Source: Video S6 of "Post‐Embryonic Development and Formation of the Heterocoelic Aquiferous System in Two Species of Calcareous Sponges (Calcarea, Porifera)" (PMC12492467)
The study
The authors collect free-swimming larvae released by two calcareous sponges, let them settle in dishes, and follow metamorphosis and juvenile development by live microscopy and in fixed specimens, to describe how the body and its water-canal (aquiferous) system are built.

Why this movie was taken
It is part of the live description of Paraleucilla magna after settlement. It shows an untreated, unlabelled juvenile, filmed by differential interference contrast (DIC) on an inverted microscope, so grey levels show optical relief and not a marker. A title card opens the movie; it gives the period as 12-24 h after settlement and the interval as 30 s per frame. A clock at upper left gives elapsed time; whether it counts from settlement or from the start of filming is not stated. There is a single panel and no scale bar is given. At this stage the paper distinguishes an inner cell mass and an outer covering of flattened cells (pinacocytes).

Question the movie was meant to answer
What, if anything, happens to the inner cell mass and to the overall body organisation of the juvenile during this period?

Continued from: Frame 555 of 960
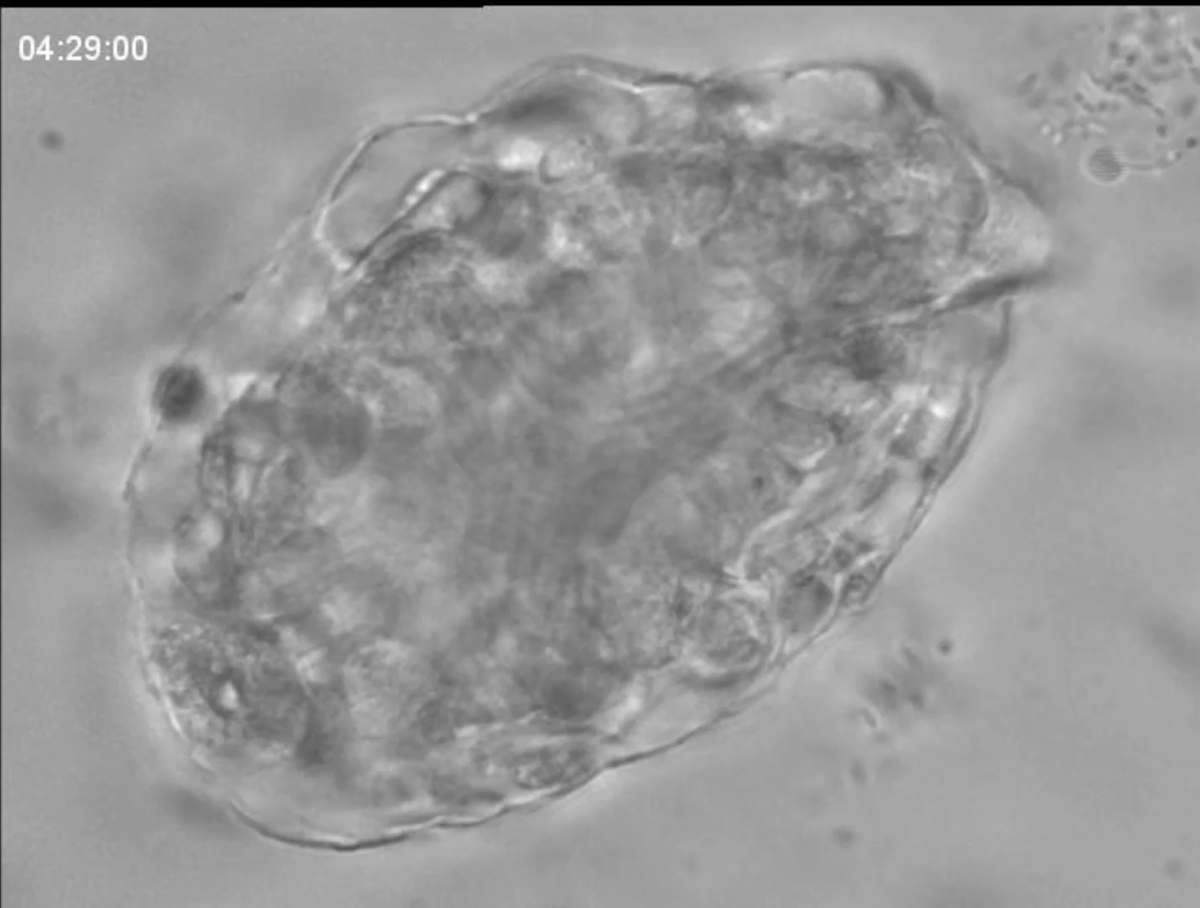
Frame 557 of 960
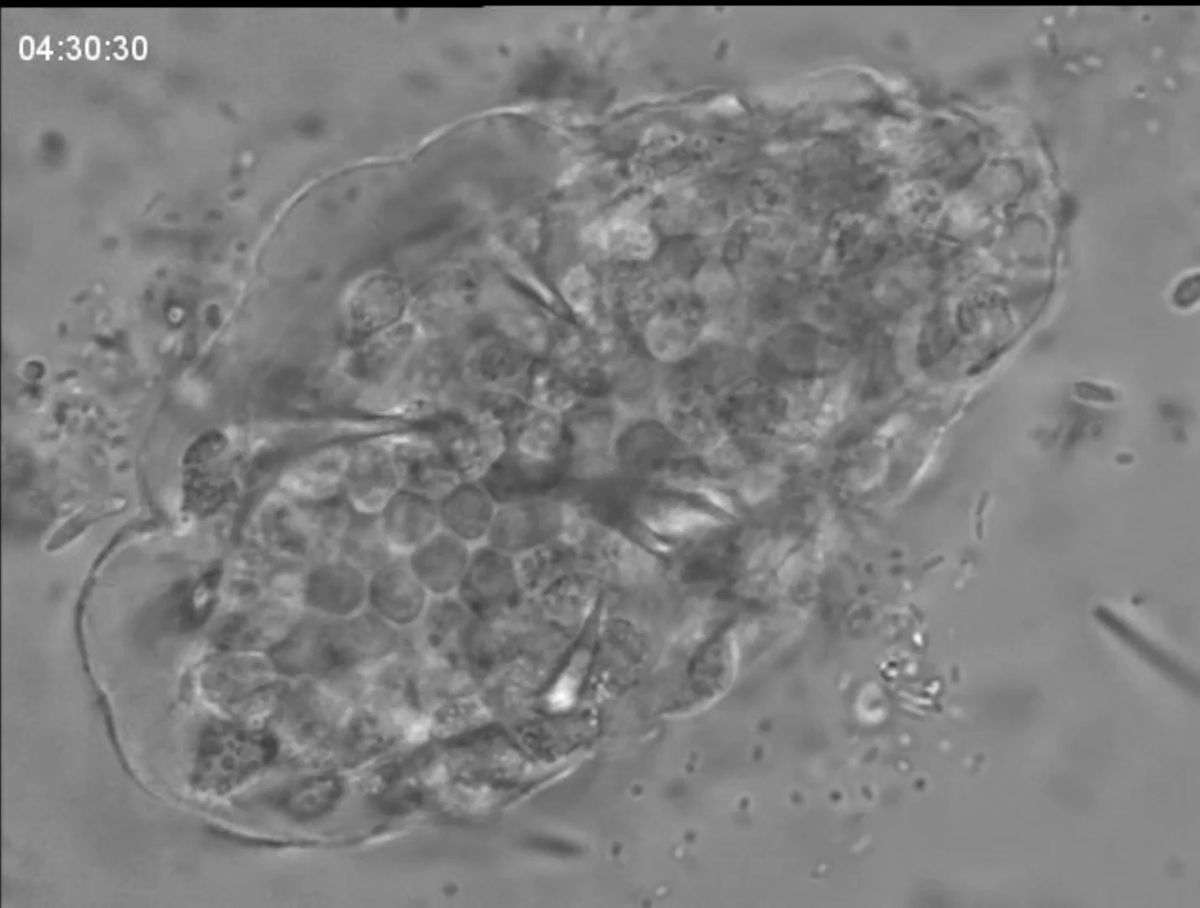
The juvenile probably did not rebuild itself in 90 seconds. The change is abrupt, and bacteria-like particles and debris outside sharpen with it, so the plane has most likely jumped to another level, perhaps nearer the dish. Inner-mass cells blurred since about 1 h are sharp again.

At this level, a patch of smooth, similar-sized cells packs into a honeycomb, with narrow seams between polygonal faces. Polygonal cells of about this size were already packed together in the first 45 minutes, so the honeycomb is not new, although it looks more regular here. They are probably inner-mass cells on the way to becoming choanocytes, though no collars or flagella are resolved and an epithelium seen face-on could look similar. Coarsely granular, vesicle-filled cells lie mostly around them, so the mass contains at least two cell types.

Several tapered, straight-edged structures also lie inside the body, probably spicules. Two on one flank lie near the short needles seen in the first hour and are probably the same ones. A short, broad tapered one near the opposite flank, about two cell widths long, was not evident there in the first hour. The pinacocytes still enclose broad clear spaces; the spicule tent is not seen here, so its fate is unknown. No chamber or osculum is evident.

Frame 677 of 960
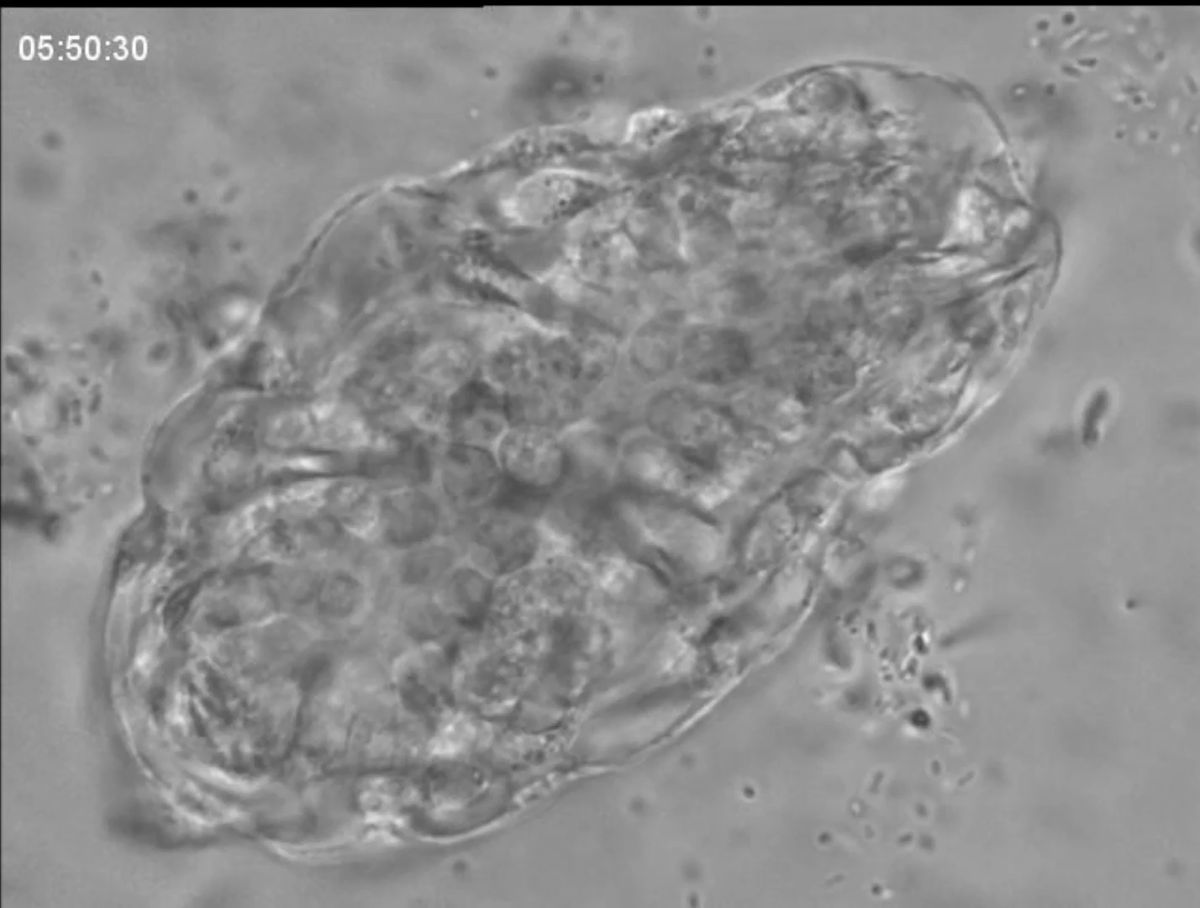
The juvenile keeps its skeleton in place while the soft tissue around it goes on reshaping. The authors circle the mid-body and label the rods diactines, two-rayed spicules, which confirms the interior spicules I inferred; their wording, still present, fits rods made earlier. A converging pair there and a tapered rod nearer the flank hold almost the same positions from 4:30 to 5:37, so the spicules seem anchored in the mass at this level. A smooth, elongated body at the pair's base may be a sclerocyte, out-of-focus spicule or small space.

The honeycomb of polygonal cells appears in more than one region, most clearly at 5:37, so this packing is not confined to one patch. It fades and returns with focus, giving no evidence of differentiation.

The pinacocytes hold a large blister on one flank through 5:48. By 5:50 it looks lower and the body broader and smoother, but the outline now resembles the one before 4:30 and the rod at the needle end is sharp again. The plane has therefore probably shifted back part of the way, and a real flattening of the blister cannot be claimed. No choanocyte chamber or osculum is evident.

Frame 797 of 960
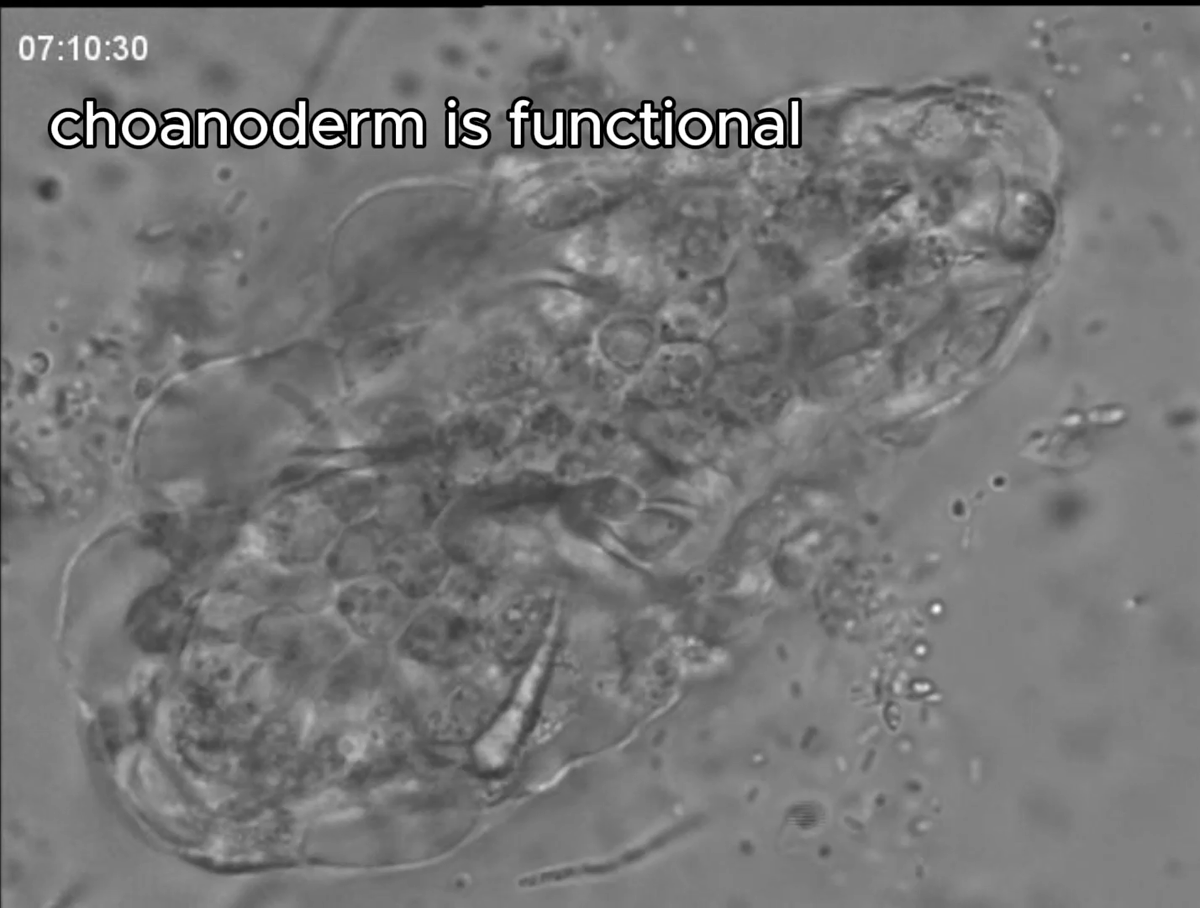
The juvenile is enlarging its skeleton beside an inner mass that looks like an epithelium. The broad, tapered spicule near the opposite flank, in view since 4:30, lengthens in view from about two and a half cell widths at 6:04 to about three at 7:10, while its blunt base moves toward the covering. By 6:57 a thin second arm points from that base, so this is probably a multi-rayed spicule being secreted. Lengthening across several focal levels favours growth, although tilt toward the plane could contribute.

The authors label a functional choanoderm, the choanocyte layer. Smooth polygonal cells interlock clearly at 6:30. By 6:57 and 7:10 many in that region show dark granules, which might be ingested particles, but original inclusions or another focal level could look the same. Flagella are not resolved, and at 30 s per frame their beating could not be followed, so function rests on the authors' label. No osculum or clearly bounded chamber is evident.

The pinacocytes lift widely off one flank: blisters already present by 5:56 form one long clear space at 6:57, divided by a notch at 7:10. On the spicule's own flank a rounded blister stands out at 6:14 and has spread into a long clear strip by 6:21. Fluid is probably collecting there while attachments partition it.

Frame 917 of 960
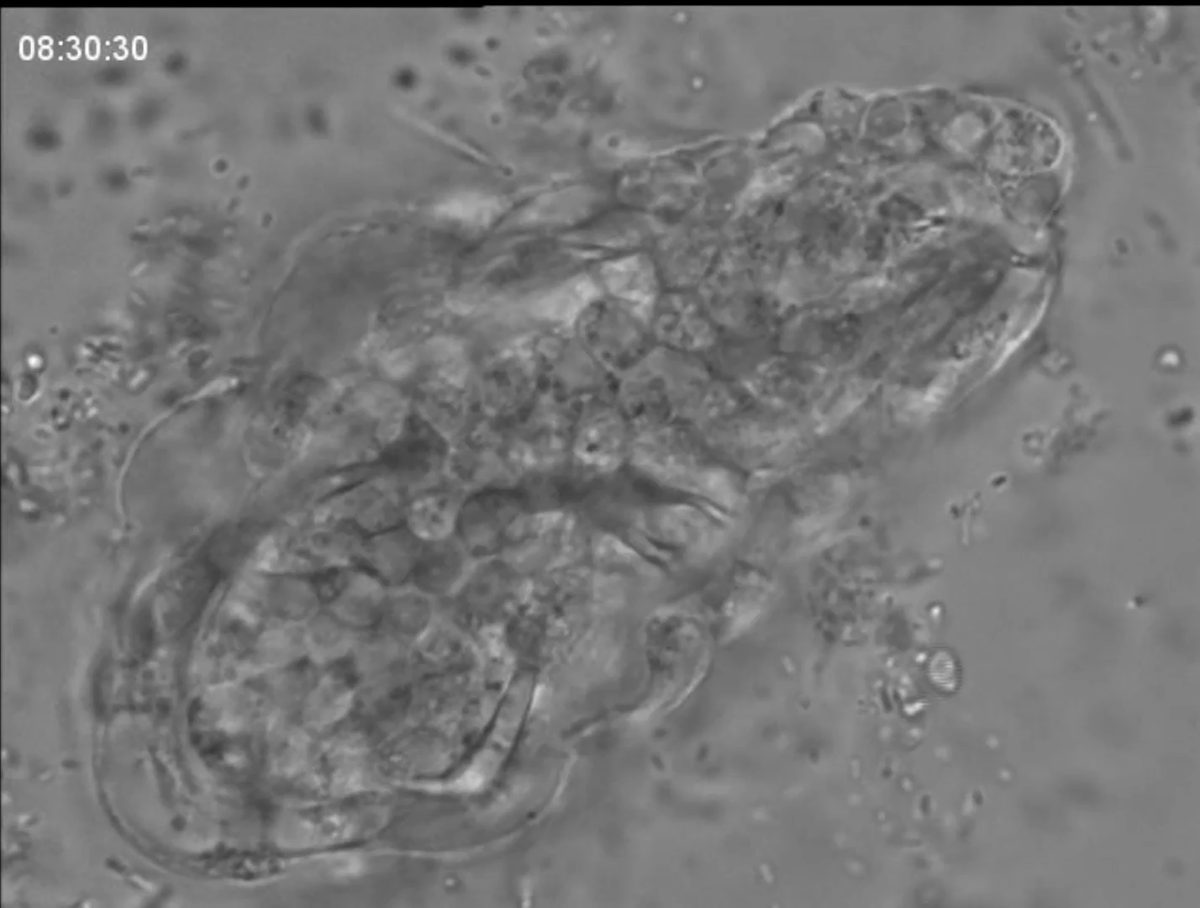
Sclerocytes are probably building a multi-rayed spicule, which the authors label as triactine (three-rayed) secretion. The broad ray near the flank, about three cell widths long at 7:10, reaches a little over three by 7:45 and then changes little. The thinner arm at its base, already present at 6:57, is clear at 7:17 and 7:29 and makes an L shape at 7:50, 8:04 and 8:30; in the sharpest views it is longer at 8:04 and 8:33 than at 7:17 to 7:29. This fits rays growing outward from a shared base. In other calcareous sponges, six sclerocytes make a triactine, a pair for each ray (PMC5390275). No such cells can be identified here, and a third ray may be missing or point out of plane. The arm nearly disappears at 8:17, so focus strongly affects its visible length and no exact growth rate can be read.

The diactine pair keeps its place, and a rod meets the covering at the needle end from 8:04. Around the opposite end, the pinacocytes enclose a wide clear space by 8:30, setting off the rounded inner mass. Its polygonal cells still fit a choanoderm; a row of rounded cells beside the diactine pair shows bright rims around a darker centre from about 8:16. No open chamber or osculum is evident.

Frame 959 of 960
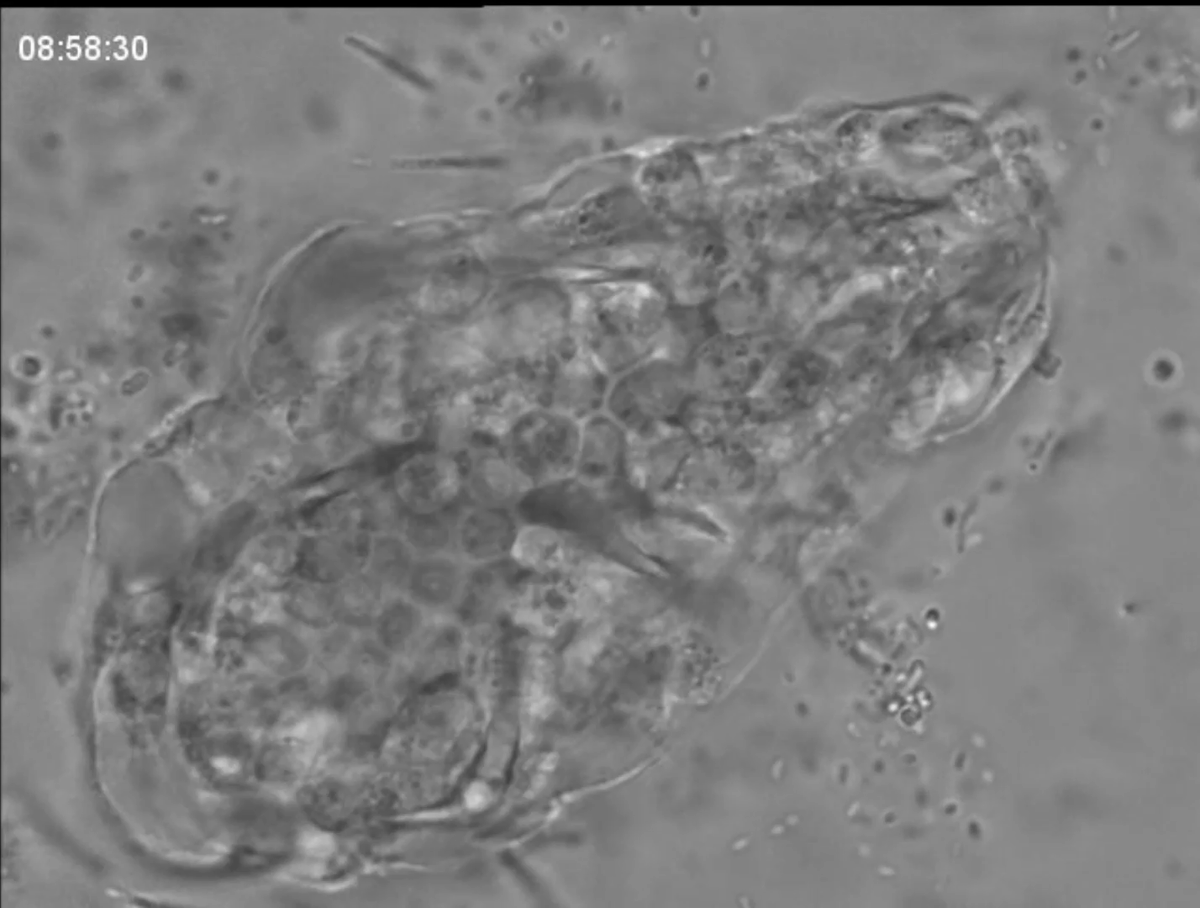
The juvenile ends the record with a developing skeleton and a patch of epithelium-like inner cells, but no visible open water system. In the rounded inner mass, polygonal cells stay interlocked throughout, and by 8:54 to 8:58 several show a small round centre. This could be a nucleus, or a collar or flagellar base seen end-on. It fits a choanoderm viewed face-on but cannot show pumping.

The two-armed spicule persists throughout, supporting the triactine reading. Its broad ray stands more upright by 8:58 while its far end blurs, so it has probably tilted, with some focus change; neither further lengthening nor a third ray is clear.

Pinacocytes keep moving fluid: the notched flank beyond this spicule becomes one smooth, lifted sheet by 8:58, while the covering draws close around the spicule's base. Over the whole movie, the lasting gain is in the skeleton, where a multi-rayed spicule has lengthened beneath a restless covering. The inner mass shows polygonal cells of similar size near the start and at the end, so its differentiation cannot be read from packing alone, and an olynthus with a clear chamber and osculum is not demonstrated.

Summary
The juvenile combines a deformable, fluid-filled outer compartment with a compact inner mass and a growing skeleton. Pinacocytes form a thin covering that repeatedly lifts, notches and settles over minutes. Probably they contract, spread and change attachments, moving fluid around the subsuperficial space. At 3:24 and again at 3:32 a strand ties covering to mass, dividing clear spaces. Granular cells in these spaces change place or shape, although focus often obscures migration.

Spicules were present early. One rocks to a shallower angle near 3:10 and is back by 3:24, and by 4:29 a rod appears to tent the covering. Closely packed polygonal inner cells show at 0:13–0:45, blur as the plane changes near 1:00, and return with interior diactines after an abrupt focal jump at 4:30. From then on, the main lasting change is one spicule, labelled triactine secretion by the authors. Its broad ray lengthens from about two cell widths at 4:30 to a little over three by 7:45, and a second arm shows by 6:57. Sclerocytes probably secrete these spicules, but cannot be identified.

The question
The movie answers partly. It shows that the two-layered body persists, with a restless pinacocyte covering (frames 431, 457, 555), and that the skeleton is being added to (frames 557, 797, 917). The inner mass contains interlocked polygonal cells in frames 677, 797, 917 and 959, consistent with the choanoderm the authors label. Differentiation is not shown directly: polygonal cells of similar size already pack together in the first 45 minutes, before the authors call this layer functional, and no collars or flagella are resolved. Beating flagella are reported in the authors' separate real-time movie of this species, not here. No clearly bounded chamber, pore or osculum is evident, even in frame 959, so pumping and a completed olynthus are not demonstrated. Openings outside the focal plane could be missed.

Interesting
The covering may be held by extensible tethers. A strand shortens or disappears by 3:28 and returns nearby by 3:32 as the sheet lifts. Such tethers could limit swelling and partition fluid. Confidence is moderate for attachment, low for contractility. Fast volumetric imaging with membrane and actin labels, then laser cutting, would test this.

Spicules may load the covering mechanically. The rod at 4:29 coincides with a pointed tent, and a small dark body lies just outside the sheet at its tip from about 3:53 to 4:24, either an emerging point or something adhering. Confidence is moderate for contact, low for active pushing. The triactine ray's lengthening is moderately secure as growth, since tilt could contribute. Polarised-light stacks with labelled sclerocytes and actin inhibition could separate growth and transport from body contraction.

Polygonal cells vary in their contents: many show dark granules at 6:57–7:10, and some inner cells show round centres from about 8:16 to the end. Granules could be maternal reserves or ingested particles; centres could be nuclei or end-on collars. Confidence in either is low. Fluorescent-bead feeding, nuclear and tubulin labels, and electron microscopy would distinguish them.

